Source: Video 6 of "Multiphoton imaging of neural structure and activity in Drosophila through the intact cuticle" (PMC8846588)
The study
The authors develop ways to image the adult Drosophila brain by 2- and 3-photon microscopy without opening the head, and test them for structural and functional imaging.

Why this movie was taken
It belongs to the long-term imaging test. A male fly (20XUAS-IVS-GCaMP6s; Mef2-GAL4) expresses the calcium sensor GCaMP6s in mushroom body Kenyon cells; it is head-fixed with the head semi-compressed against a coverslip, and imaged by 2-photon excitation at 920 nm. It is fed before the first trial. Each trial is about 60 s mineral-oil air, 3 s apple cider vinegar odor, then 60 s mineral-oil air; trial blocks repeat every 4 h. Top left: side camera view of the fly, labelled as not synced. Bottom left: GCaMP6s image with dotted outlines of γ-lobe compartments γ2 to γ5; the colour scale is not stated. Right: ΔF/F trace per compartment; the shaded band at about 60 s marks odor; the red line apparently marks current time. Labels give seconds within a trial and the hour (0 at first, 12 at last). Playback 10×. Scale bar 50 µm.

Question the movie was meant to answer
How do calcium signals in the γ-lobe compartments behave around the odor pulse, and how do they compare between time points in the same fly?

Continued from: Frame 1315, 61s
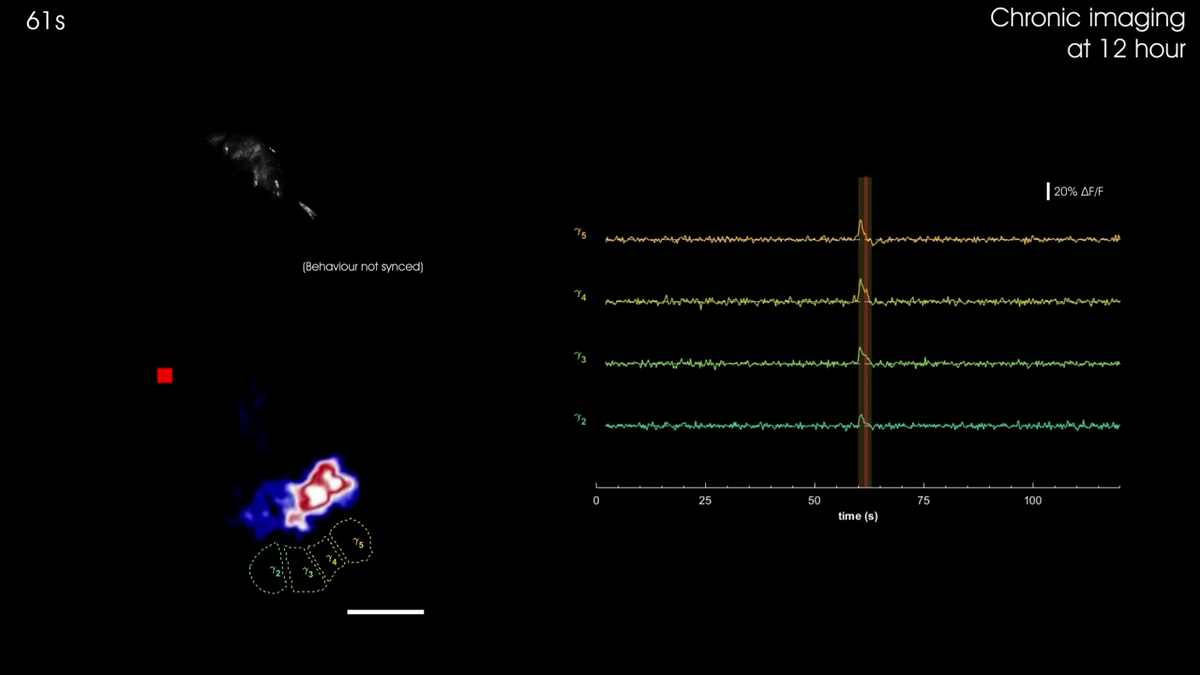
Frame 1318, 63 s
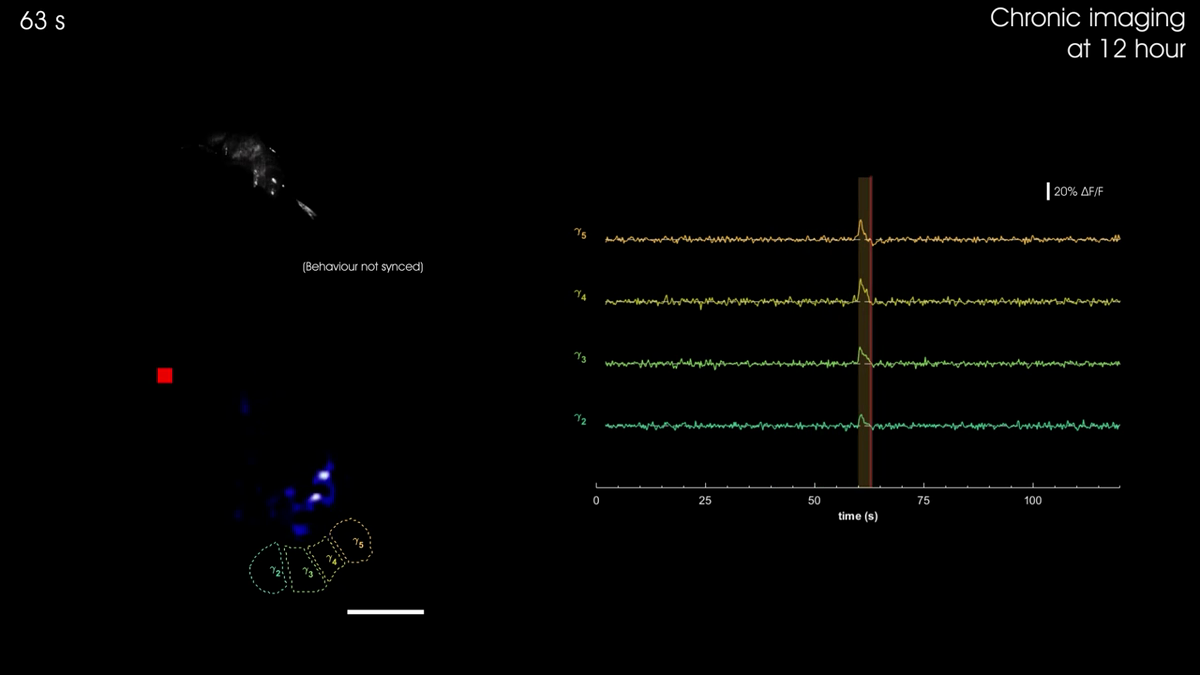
The γ Kenyon cells again shut their response down while vinegar is still marked as on, the fourth trial to do so. The intense band of 61 s has shrunk by 63 s to weak fragments through γ3–γ4 and two brighter spots around γ4 and its border with γ5. These spots lie within the region that was strongest at the peak, so they are probably residual calcium still bound to GCaMP6s rather than new firing. Adaptation, synaptic depression and APL feedback remain likely causes, though thinning of the odor plume is not excluded.

The compartments do not recover identically. The far end of γ5 is dark as its trace drops below baseline, by up to 6% just after 63 s, while γ3 and γ4 fall more gradually: γ5 is at half its peak by about 61.1 s, they only by about 61.9 s. γ5 also emptied ahead of γ3 and γ4 in the three earlier trials, most clearly at 0 h. A repeat this consistent favours a real compartment difference in inhibition or clearance, although the dip itself could include slight movement.

The probable vertical lobe keeps only a faint spot, like those seen there without odor.

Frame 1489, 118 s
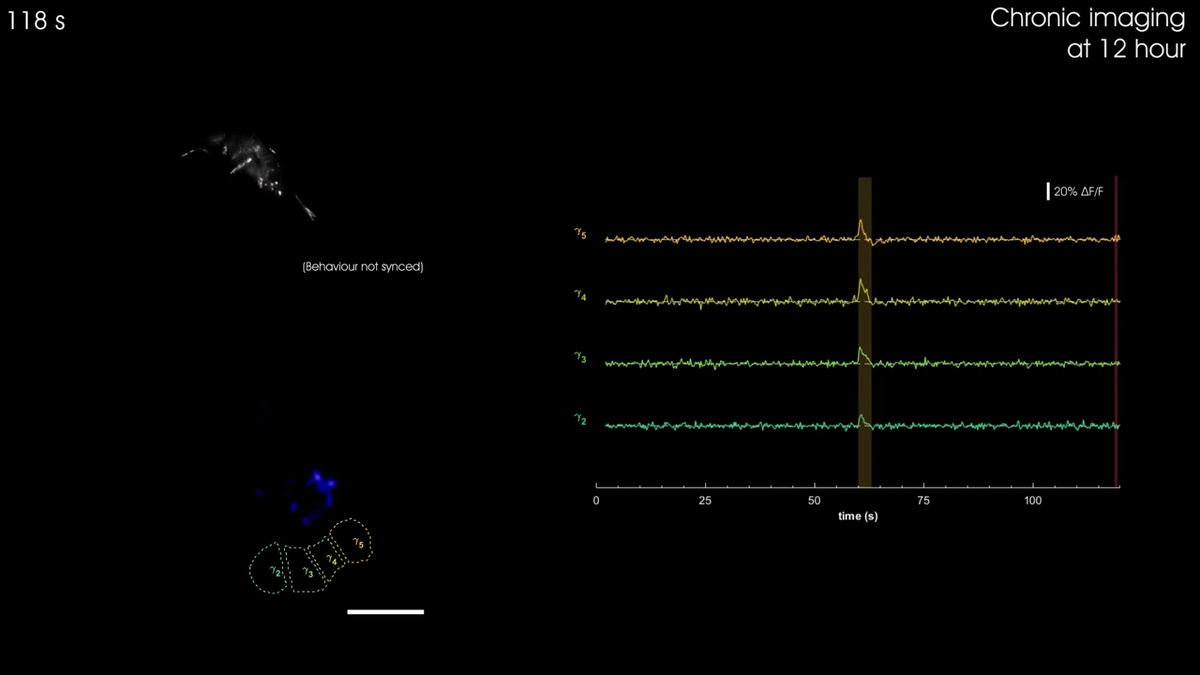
The γ Kenyon cells return to rest after vinegar and stay there, so at 12 h the axons still clear their calcium and show no rebound. The bright spots around γ4 at 63 s are gone by 73 s, when the lobe is almost dark. The shallow γ5 dip recovers within seconds, which would fit brief inhibition or slight movement.

Weak patches then come and go, more numerous at 82 and 100 s, few at 110 s, and clustered around γ4 at 118 s, over flat traces. Noise or small brain movement remains likelier than lobe-wide spiking. The 118 s cluster lies close to the 63 s spots, so the previous note should not have used position as evidence for residual calcium; their greater brightness and falling traces are better support.

The fly still moves its legs at 12 h, so it has survived the session. Across four trials, the quiet baseline, brief odor response and full recovery persist, while peak size varies without steady decline.

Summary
Γ Kenyon cells receive odor input from projection neurons; spikes let calcium into their axons, and GCaMP6s reports it compartment by compartment. In four trials from one fly (0, 4, 8 and 12 h), the lobe stayed near baseline through most of about 60 s of clean air. Vinegar then raised calcium in γ2–γ5 together, cresting in the traces within about 0.6–0.8 s, with image signal along the lobe at 60–61 s. At 8 h, and more weakly at 4 h, calcium began rising 2–3 s before the odor marker. The response mostly collapsed by 62–63 s, probably through receptor adaptation, synaptic depression and APL inhibition, though odor concentration at the antenna was not measured. The traces returned to baseline within seconds, dipping about 2% below it at 4 and 8 h, with no clear offset or late response up to 118–119 s. Shifting spots at rest had no trace rises that stood out and are probably mostly noise. Leg movements through 12 h show that the fly survived. The pathway from antenna to axonal calcium, and calcium clearance, therefore still worked.

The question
The movie answers this partly. It clearly shows a brief rise shared by all four compartments around the pulse, followed by full recovery, at every time point. The 60–63 s frames show the rise and fall, the 118–119 s frames show recovery, and the full traces allow comparison. Peaks were roughly 14–19% ΔF/F at 0 h, 20–29% at 4 h, 17–20% at 8 h and 12–24% at 12 h, without steady decline; γ2 was weakest at 0, 8 and 12 h. With one displayed trial per time point, one fly and an unstated image scale, small differences between hours or compartments cannot be separated from trial variability, depth or labelling. ΔF/F also hides slow baseline changes.

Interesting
1. Calcium rises before the odor marker in all compartments, by about 4% at 8 h and 2% at 4 h, and hardly at 0 or 12 h. The authors' companion recording from a walking fly shows a similar early rise of about 5%. Variable odor leak, airflow or a timing offset is likeliest; anticipation is unsupported. I am confident of the 4 h and 8 h rises, but not of their cause. Photoionization measurements at the antenna, blank-air pulses and randomized onset would test it.

2. γ5 falls earlier than γ3 and γ4 in all four trials, and dips about 3% below baseline after the pulse at 12 h, while γ3 and γ2 keep a tail of about 4% at 0 h. This could mean local inhibition (APL can act locally, PMC7541083), dopaminergic modulation or clearance. Confidence is moderate for the timing difference in this fly, low for its cause. Repeated trials with a calcium-insensitive reference, then APL or dopamine-neuron silencing, would test it.

3. A patch or column beyond the γ-lobe brightens with vinegar in every trial, most at 4 h and barely at 12 h, when γ2 is also weakest. It is probably the vertical lobe, implying α/β or α′/β′ responses, since adult γ axons do not enter it (PMC4273437); its fading at 12 h may be a focus shift. Confidence is high for the response at 0, 4 and 8 h, lower for identity. Subtype-specific drivers with volumetric imaging would test it.

